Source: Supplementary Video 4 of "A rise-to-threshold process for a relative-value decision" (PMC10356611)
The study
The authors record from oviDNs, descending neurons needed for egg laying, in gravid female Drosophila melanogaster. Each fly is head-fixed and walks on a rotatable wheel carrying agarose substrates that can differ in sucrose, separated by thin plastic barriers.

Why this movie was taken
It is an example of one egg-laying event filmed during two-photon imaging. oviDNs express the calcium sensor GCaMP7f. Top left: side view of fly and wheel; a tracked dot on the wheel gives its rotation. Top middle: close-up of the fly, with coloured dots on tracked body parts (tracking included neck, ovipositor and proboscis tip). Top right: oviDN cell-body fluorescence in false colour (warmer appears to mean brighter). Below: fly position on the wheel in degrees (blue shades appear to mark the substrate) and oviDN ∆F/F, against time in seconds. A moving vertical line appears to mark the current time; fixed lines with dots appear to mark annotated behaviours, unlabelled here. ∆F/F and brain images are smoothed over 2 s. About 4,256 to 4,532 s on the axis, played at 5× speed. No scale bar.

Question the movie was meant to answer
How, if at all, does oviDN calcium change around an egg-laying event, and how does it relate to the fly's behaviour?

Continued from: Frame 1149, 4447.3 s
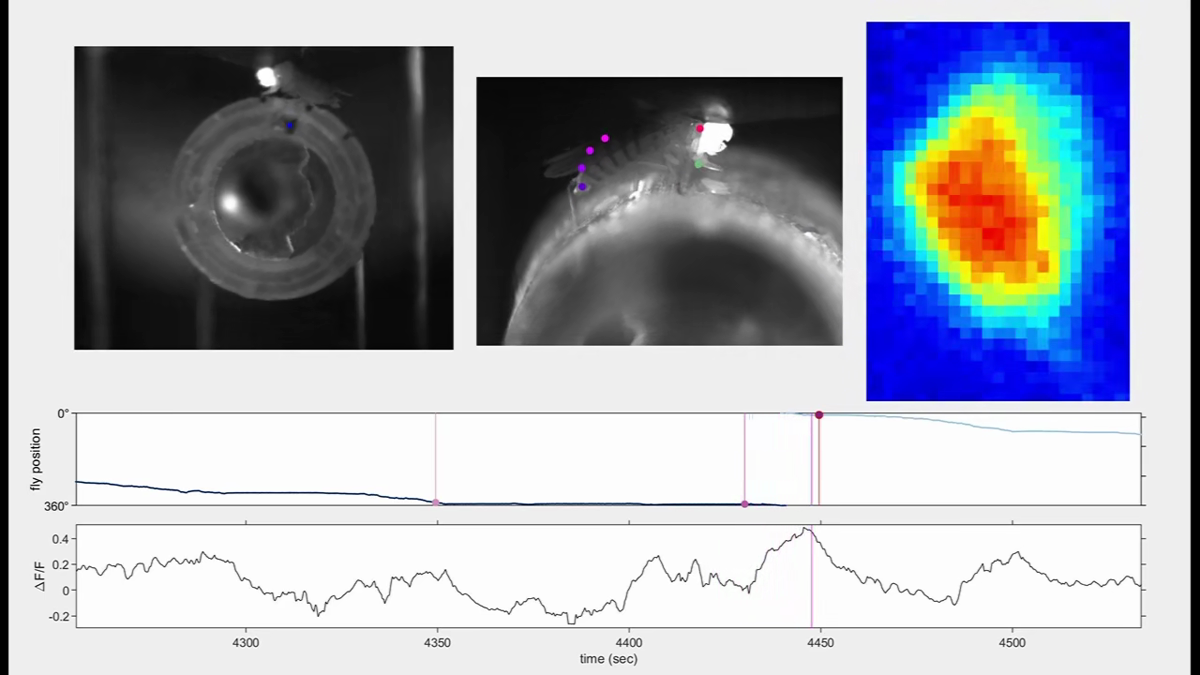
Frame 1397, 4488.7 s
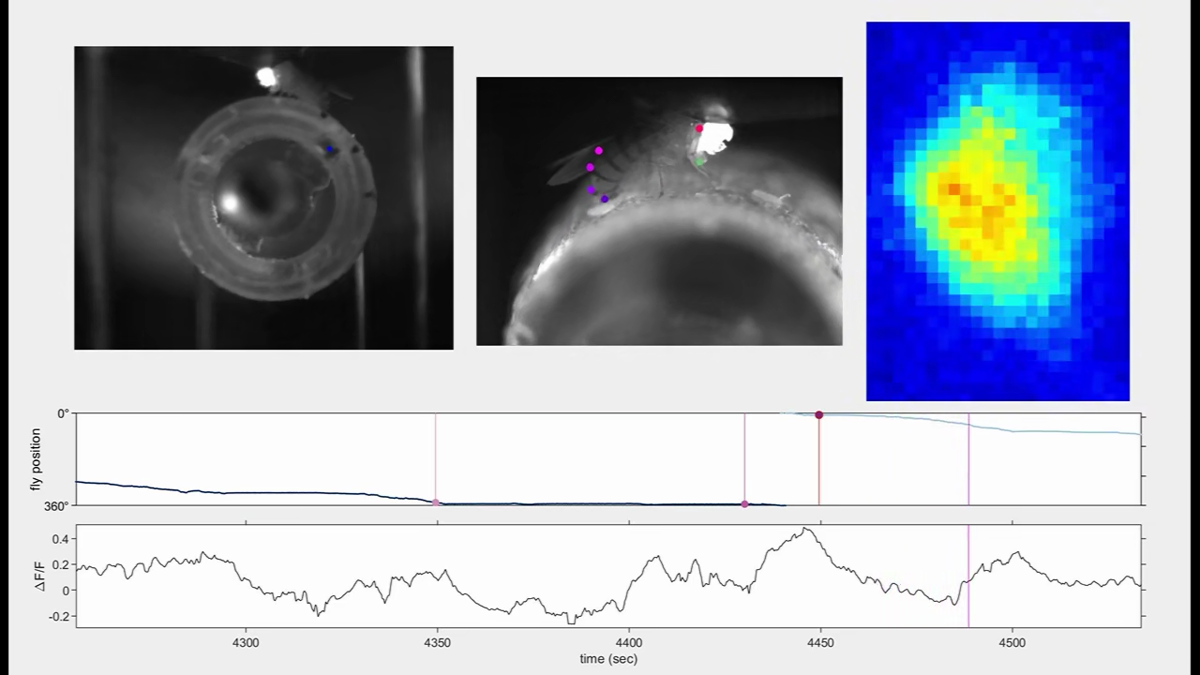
The female has completed her abdominal bend and very probably laid her egg near 4,450 s, just after the oviDN peak, and has since walked on. Her tip opened and swung down at about 4,448.5 s, and within a second a faint pale body lay between ovipositor and agarose. The last behaviour mark falls here, and the movie's arrowhead points at this spot from 4,449 to 4,458 s. That mark probably covers both bend completion and deposition, which another example from the study marks about 3 s apart. The new egg is hard to separate from older eggs and the bright barrier beside it. The site is just past the boundary, on the new substrate. Abdominal and uterine muscles probably expelled the egg.

She then curled her tip tightly forward and kept it along the agarose until about 4,487 s, walking some 35 to 40° from about 4,465 s. Females in other work curl the abdomen and drag it while leaving a fresh egg (PMC10713638). The clear oval now beneath her ovipositor is an older egg: it lay under her head around 4,450 s and the turning wheel carried it back beneath her tip.

∆F/F peaked near 4,446 s, about 4 s before the mark, was still about 0.4 there, and fell over some 35 s to roughly −0.1 while the tip stayed curled. It has rebounded to about 0.1 as she raises the tip, with the soma rewarming. High calcium thus accompanied the laying bend but not the long curl that followed.

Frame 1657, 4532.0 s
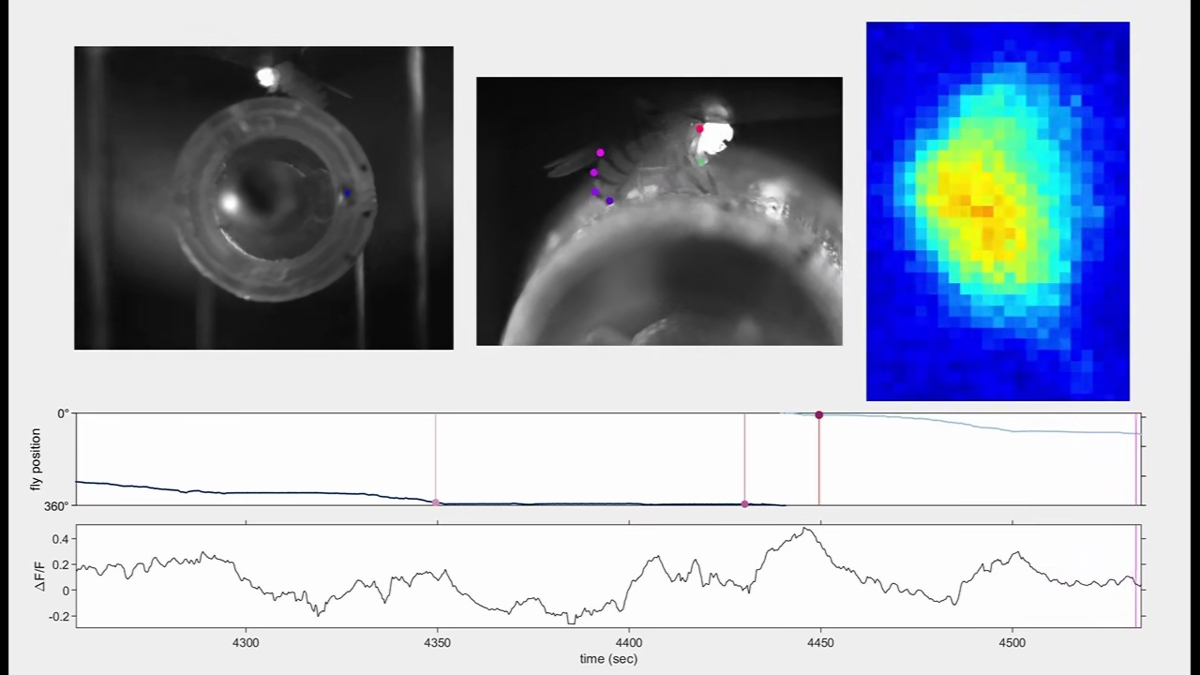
The female walks farther from her laying site and then settles, while her oviDN returns to a low-to-intermediate calcium level. She advanced about 35° along the same substrate, most of it before 4,500 s, carrying the older egg that had been beneath her ovipositor out of reach behind her tail; the pale body now beneath her legs is probably another older egg that had been ahead. At about 4,507 s, having stopped, she curled her abdominal tip forward along the agarose again and held it there for about 20 s, partly uncurling it over the last few seconds without leaving a visible egg. She may be rubbing or cleaning the ovipositor, but probing is also possible.

The oviDN's ∆F/F rebound reached about 0.3 near 4,501 s, roughly 50 s after the marked deposition, then fell to about 0.05 by 4,515 s. The late curl began during that fall and brought no rise, so abdominal bending alone need not engage these neurons strongly. Across this event, calcium was lowest in the shortened, lifted posture, climbed through search and peaked about 4 s before the marked deposition. That fits a rising pre-laying signal, although one event cannot establish causation.

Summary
OviDNs are descending brain neurons that can engage abdominal egg-laying circuits. At the start, the female walked intermittently with her abdominal tip curled and ∆F/F near 0.15. By 4,309 s she stood still with an extended abdomen, and oviDN calcium fell to almost −0.2 near 4,319 s. She then curled her tip forward until about 4,337 s without laying, as calcium partly recovered, and walked on. From about 4,351 s she stayed at the substrate edge for over 80 s. Her abdomen stretched, then shortened and lifted at 4,370 s, and calcium reached its minimum, about −0.25, near 4,385 s; this was probably ovulation, which is hidden inside her. After a partial rise near 4,407 s and a return near zero, calcium climbed from about 4,430 s to almost 0.5 at 4,446 s as she re-extended, briefly probed the agarose and crossed onto the other substrate. She bent and very probably laid at about 4,449.5 s, where the movie marks the event. Her tip then stayed curled along the agarose until about 4,487 s, much of it while walking away, and calcium fell to −0.1. It rebounded to about 0.3 near 4,501 s, then settled near 0.05.

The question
The movie answers this for one event. oviDN calcium was lowest while she stood still with a shortened abdomen, rose over about 15 s from 4,430 s, and peaked at 4,446 s (4,447.3 s frame), about 4 s before the marked bend and deposition. It was still about 0.4 at the mark and declined over the next 35 s. This favours a gradual pre-laying rise over a step at deposition, and agrees with published accounts of a dip at ovulation and a threshold crossed just before the final bend (PMC9616500). The new egg is only faintly visible, so its timing rests mainly on the movie's mark and arrowhead. The clear oval beneath her at 4,488.7 s is an older egg carried back by the wheel. One event without manipulation cannot show that the rise triggers the bend.

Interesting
1. The oviDN rose to about 0.27 near 4,407 s and fell back while she still stood with a shortened abdomen, before the probable search mark. It may reflect the end of ovulation or a signal that stayed below threshold. I am sure of the rise and posture, unsure of the meaning. Label the egg to time its entry into the uterus, and compare early rises with successful ones.

2. Calcium rebounded from about −0.1 to 0.3 between 4,485 and 4,501 s, about 50 s after deposition, as she raised her curled tip and walked. Another example from this study shows a similar rebound, to nearly 0.3 about 53 s after its deposition mark, so chance is less likely. It might reflect release from post-laying inhibition, locomotion or preparation for the next egg. Silence reproductive-tract sensory neurons, and compare with walking bouts without laying.

3. Forward curls of the tip occurred at low or middling calcium (4,320 to 4,337 s, and 4,507 to 4,530 s), whereas the laying bend followed near-maximal calcium. Posture alone probably does not set oviDN activity; other descending or local circuits may drive the other curls. I am fairly sure of the dissociation in this cell, though other oviDNs could differ. Image several oviDNs with abdominal motor neurons, and silence oviDNs to see which curls persist.

